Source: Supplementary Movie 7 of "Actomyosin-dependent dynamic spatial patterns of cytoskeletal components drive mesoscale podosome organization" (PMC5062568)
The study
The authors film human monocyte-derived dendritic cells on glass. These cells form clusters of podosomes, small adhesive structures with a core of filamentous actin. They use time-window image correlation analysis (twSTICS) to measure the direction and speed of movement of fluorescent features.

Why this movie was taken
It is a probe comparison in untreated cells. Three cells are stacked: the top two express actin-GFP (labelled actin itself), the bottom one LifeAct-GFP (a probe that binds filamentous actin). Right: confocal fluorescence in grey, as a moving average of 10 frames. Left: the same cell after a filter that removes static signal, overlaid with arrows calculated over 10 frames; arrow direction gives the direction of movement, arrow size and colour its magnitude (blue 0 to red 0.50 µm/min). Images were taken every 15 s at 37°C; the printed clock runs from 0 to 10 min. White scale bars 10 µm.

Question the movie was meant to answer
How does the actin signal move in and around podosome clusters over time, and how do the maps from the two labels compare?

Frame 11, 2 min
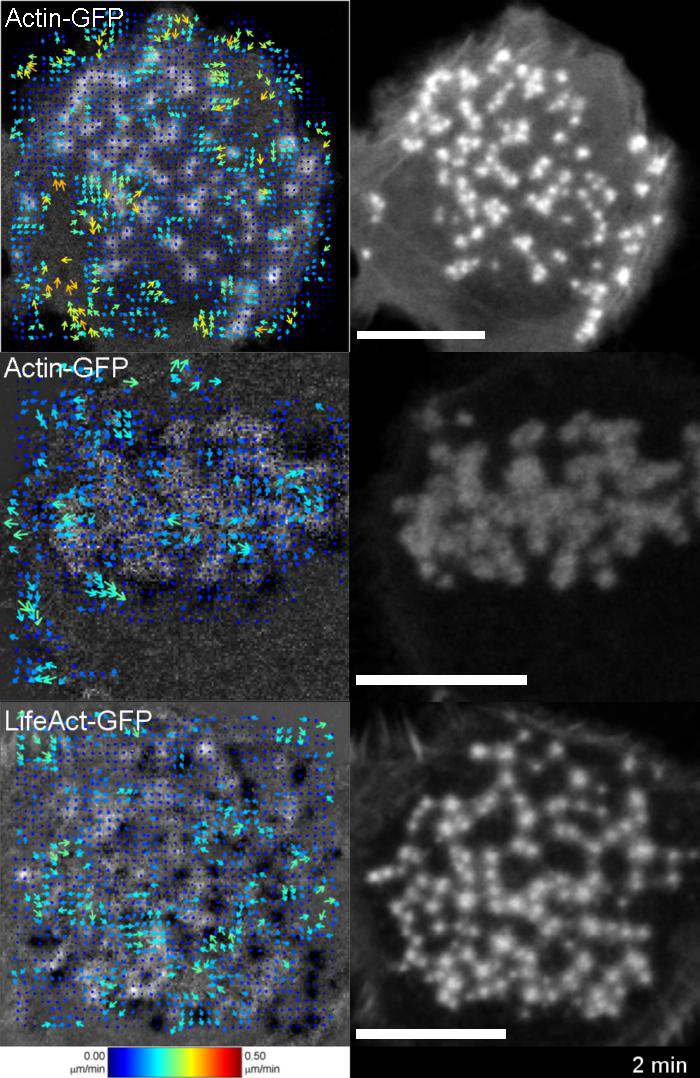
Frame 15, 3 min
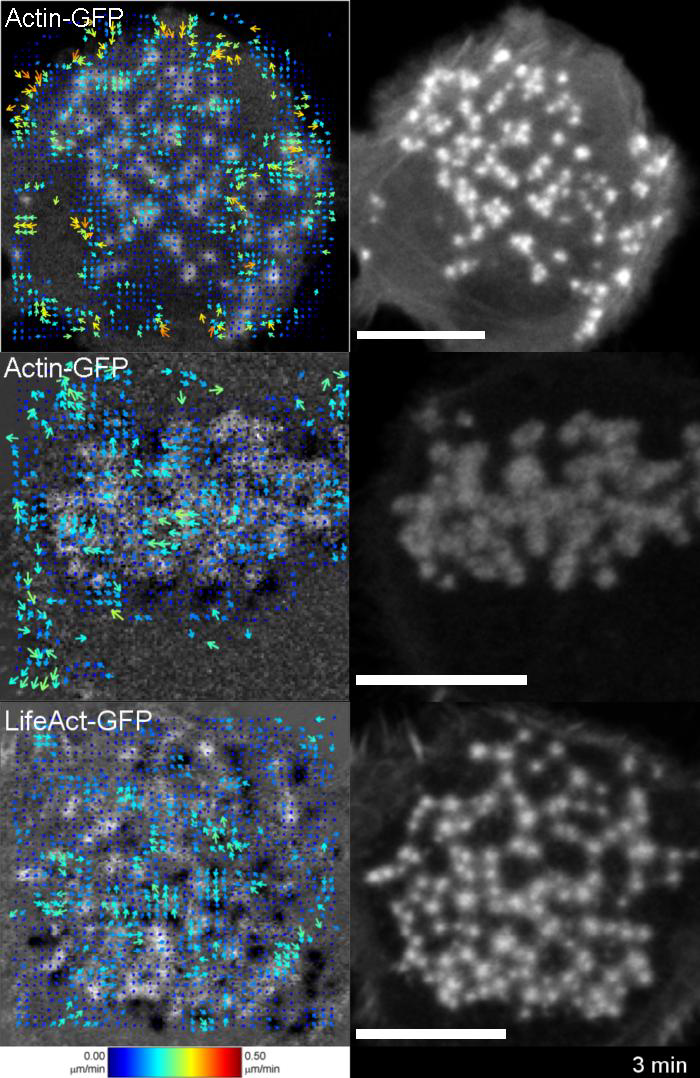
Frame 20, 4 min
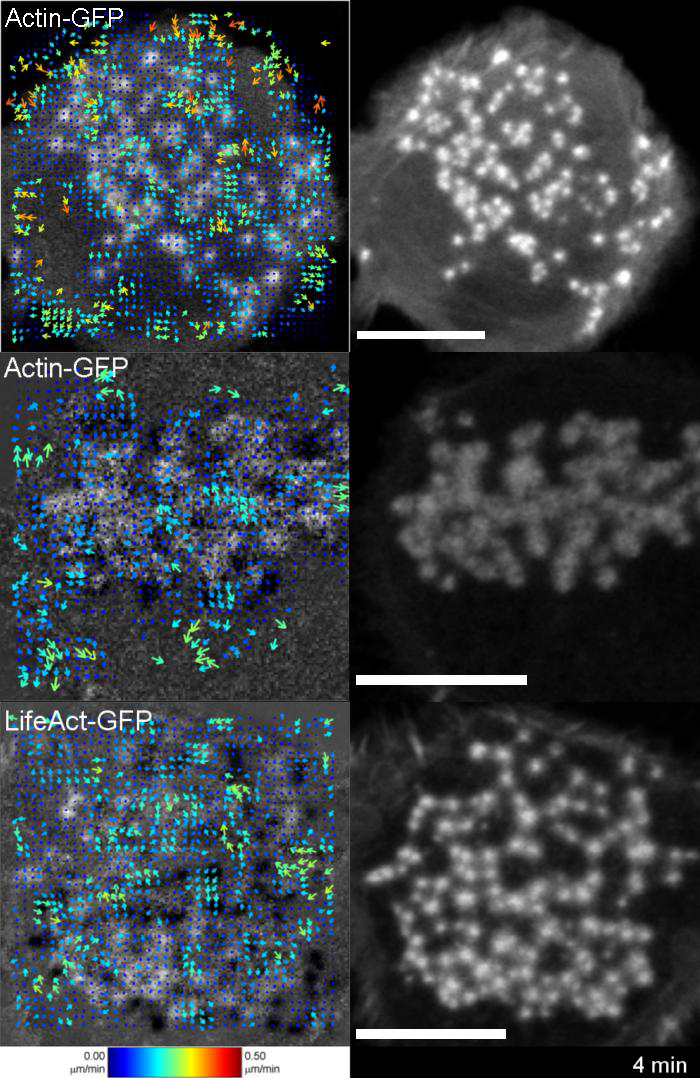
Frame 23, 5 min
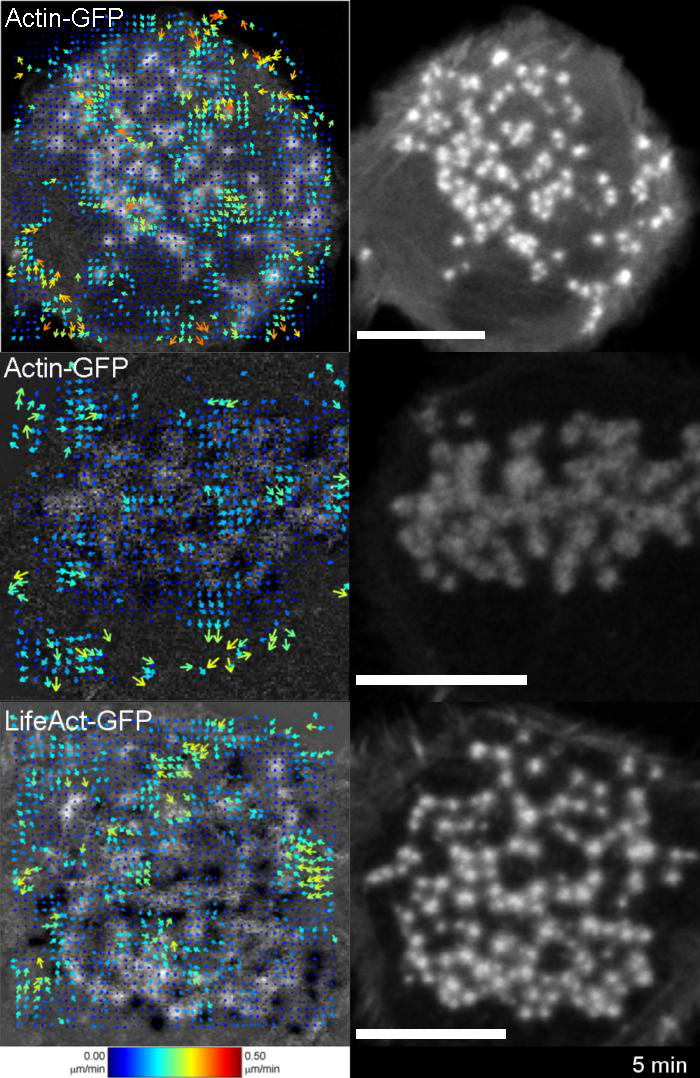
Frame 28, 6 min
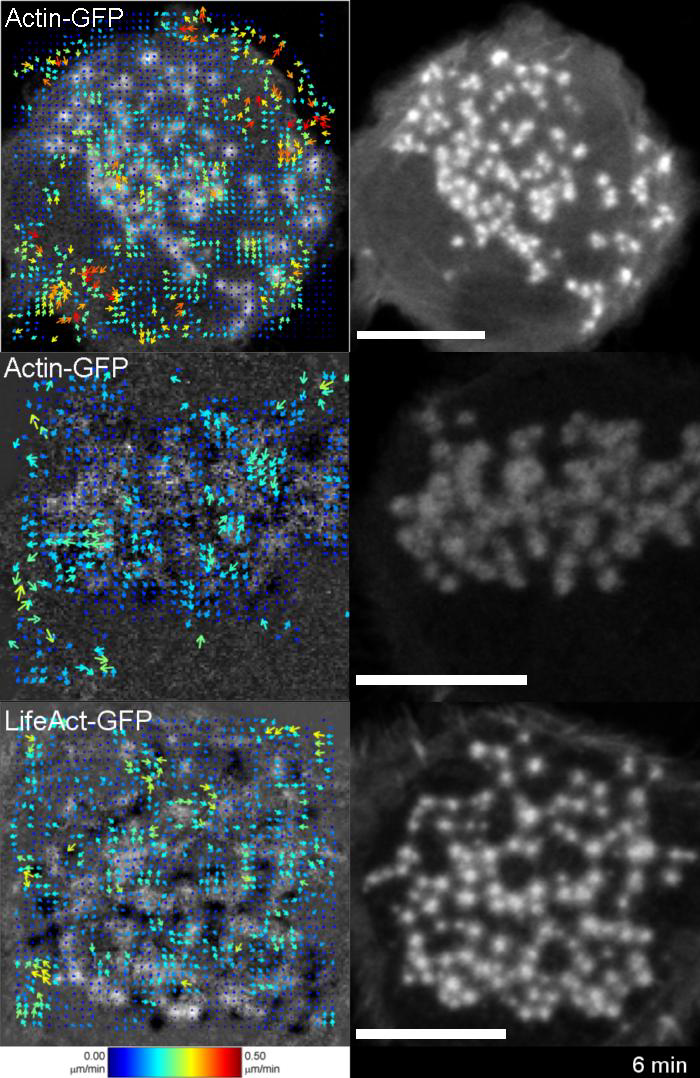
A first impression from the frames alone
Coherent vector patches cover several podosomes whose cores barely move, as expected of a phase wave of core growth. Seen: vectors align over an area larger than one core at roughly 0.15-0.25 µm/min (LifeAct side patch to about 0.3), turn or fade within a minute or two, and the next patch appears nearby. The earlier notes found the cores beneath move several times more slowly, and some brighten or dim. Known: podosome cores oscillate in actin content, and neighbours can be coordinated. Inference: the map may show the direction in which a growth phase passes between linked podosomes rather than transport of actin. Pulling through linking filaments or independent growth remain possible.

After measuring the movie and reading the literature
Arrow patches do not show a growth wave
Aligned arrows do cover several almost motionless podosomes, but in one re-analysed cell patches of the same size formed when brightness changes were exchanged at random between podosomes, so such patches are no evidence of a growth wave; slow waves could not be tested.

The first reader saw real patches. In the middle actin-GFP cell, fast arrows fill the cluster centre in frames 12-19 and then fade as an oblique patch strengthens beside them; the LifeAct cell has a larger side patch. The 20 tracked cores beneath the three patches drift at 0.007-0.101 µm/min, while arrows reach 0.27-0.29. Alignment was judged by eye.

Whether a growth phase passes along these arrows cannot be tested in this movie, because unaveraged images are missing. What can be said is that most patches are no larger than the measuring block. Each arrow summarises 2.24 µm and 2.5 min, a block holding several podosomes, and neighbouring arrows share data. Arrow-speed correlation disappears where blocks stop overlapping. The LifeAct cell is an exception in part: some patches there exceed one block several times over.

I tested cause in the paper's raw LifeAct-RFP Movie 3, one cell and 12 time windows, with my own version of the analysis. Model cores that both shifted and changed brightness came closest to the real map; each change alone did about equally well. When brightness changes were exchanged at random between cores, patches were as large and as fast, so neighbours need not be in phase order to give them. Two results limit this. Flicker of stationary cores alone gave arrows three times too slow in 12 of 12 windows. And exchanging brightness changed where arrows pointed in 12 of 12. Real growth and shrinkage therefore do steer the arrows, together with small displacements and an unmodelled remainder.

Neighbours brighten together over 1-2 µm, yet 175 pairs showed no delay along the arrows. A wave of 1-2 µm/min would have been detected; one at the map speed would not. At that speed, however, a front would advance only 0.4 µm in two minutes, less than a podosome spacing.

The source paper already describes multi-podosome patches, enlarges this one in Supplementary Fig. 3d, and proposes growth passing between podosomes (Fig. 9), while leaving the link to oscillations open. Its longer-range correlations are evidence against a purely window-made pattern and were not re-tested. PMC11987581 already separates core displacement from content changes in podosome arrow maps, and PMC10202956 models the waves. The idea is known; only the shuffle control, in one cell, is left as a modest caution.

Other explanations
1) Phase wave of core growth along arrows (about 15%). For: neighbour brightness is correlated at zero lag (0.29 at 0.6-1.2 µm, 0.02 at 2.5-4 µm); shuffling lowers directional match in 12 of 12 windows; the LifeAct patches exceed one window. Against: no lag along vectors (n=175); shuffled phases make equal patches; 0.2 µm/min for 2 min is 0.4 µm, under one spacing (1.17 µm). Untested: waves at or below about 0.5 µm/min (expected asymmetry only 0.04-0.10). Imposed waves on frozen cores over the real background read as about zero, which shows map insensitivity, not absence of waves; without that background a 0.46 wave read 0.12 and a 1.0 wave -0.01.
2) Actin transport or pulling along linking filaments (about 15%, may coexist). For: the authors' WASP and inhibitor data; the residual correlation 0.36, which may also be misfit. Filaments are not resolved; untested.
3) Small core displacements alone: partial. Moving cores of constant brightness give 0.095 median speed and correlation 0.40. Steady joint translation is disfavoured: core velocity projected on strong vectors 0.018 vs 0.308 µm/min, although core mean velocity still correlates 0.24 with the vectors.
4) Stage drift or noise: disfavoured in Movie 3. Cumulative drift 0.6 px over 96 frames, static control near zero.

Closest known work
Nearest: PMC11987581 (opened, parts read; J Microsc 2024). Same: podosome STICS mixes 'contiguous' displacement with 'noncontiguous' F-actin content changes between structures that barely move, shown by simulation and in LifeAct-GFP DCs, where the two can point in opposite directions. Different: they filter to recover propagation and report visible actin waves; no brightness shuffle in the parts read. Left as new: only the shuffle control, n=1 cell.
PMC10202956 (opened, parts read; Nat Commun 2023): model and LifeAct data for waves of core height, period about 400 s, length about 3 µm, lifetime about 5 min; the same wave interpretation, and it says STICS must be tuned to minimise lateral displacements.
PMC5062568 (source, opened): neighbour correlation and the wave hypothesis.

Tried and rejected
My earlier wording that stationary flickering podosomes give similar patches was too strong: size is similar, speed is three times too low, and it is withdrawn. The first surrogates damped all vectors and were rebuilt. One tracking script failed on the LifeAct cell and was redone. The continuous-wave control returned NaN and is not counted. Statistics in Movies 18 and 20 are crude. I set the lag control's wave strength by hand.

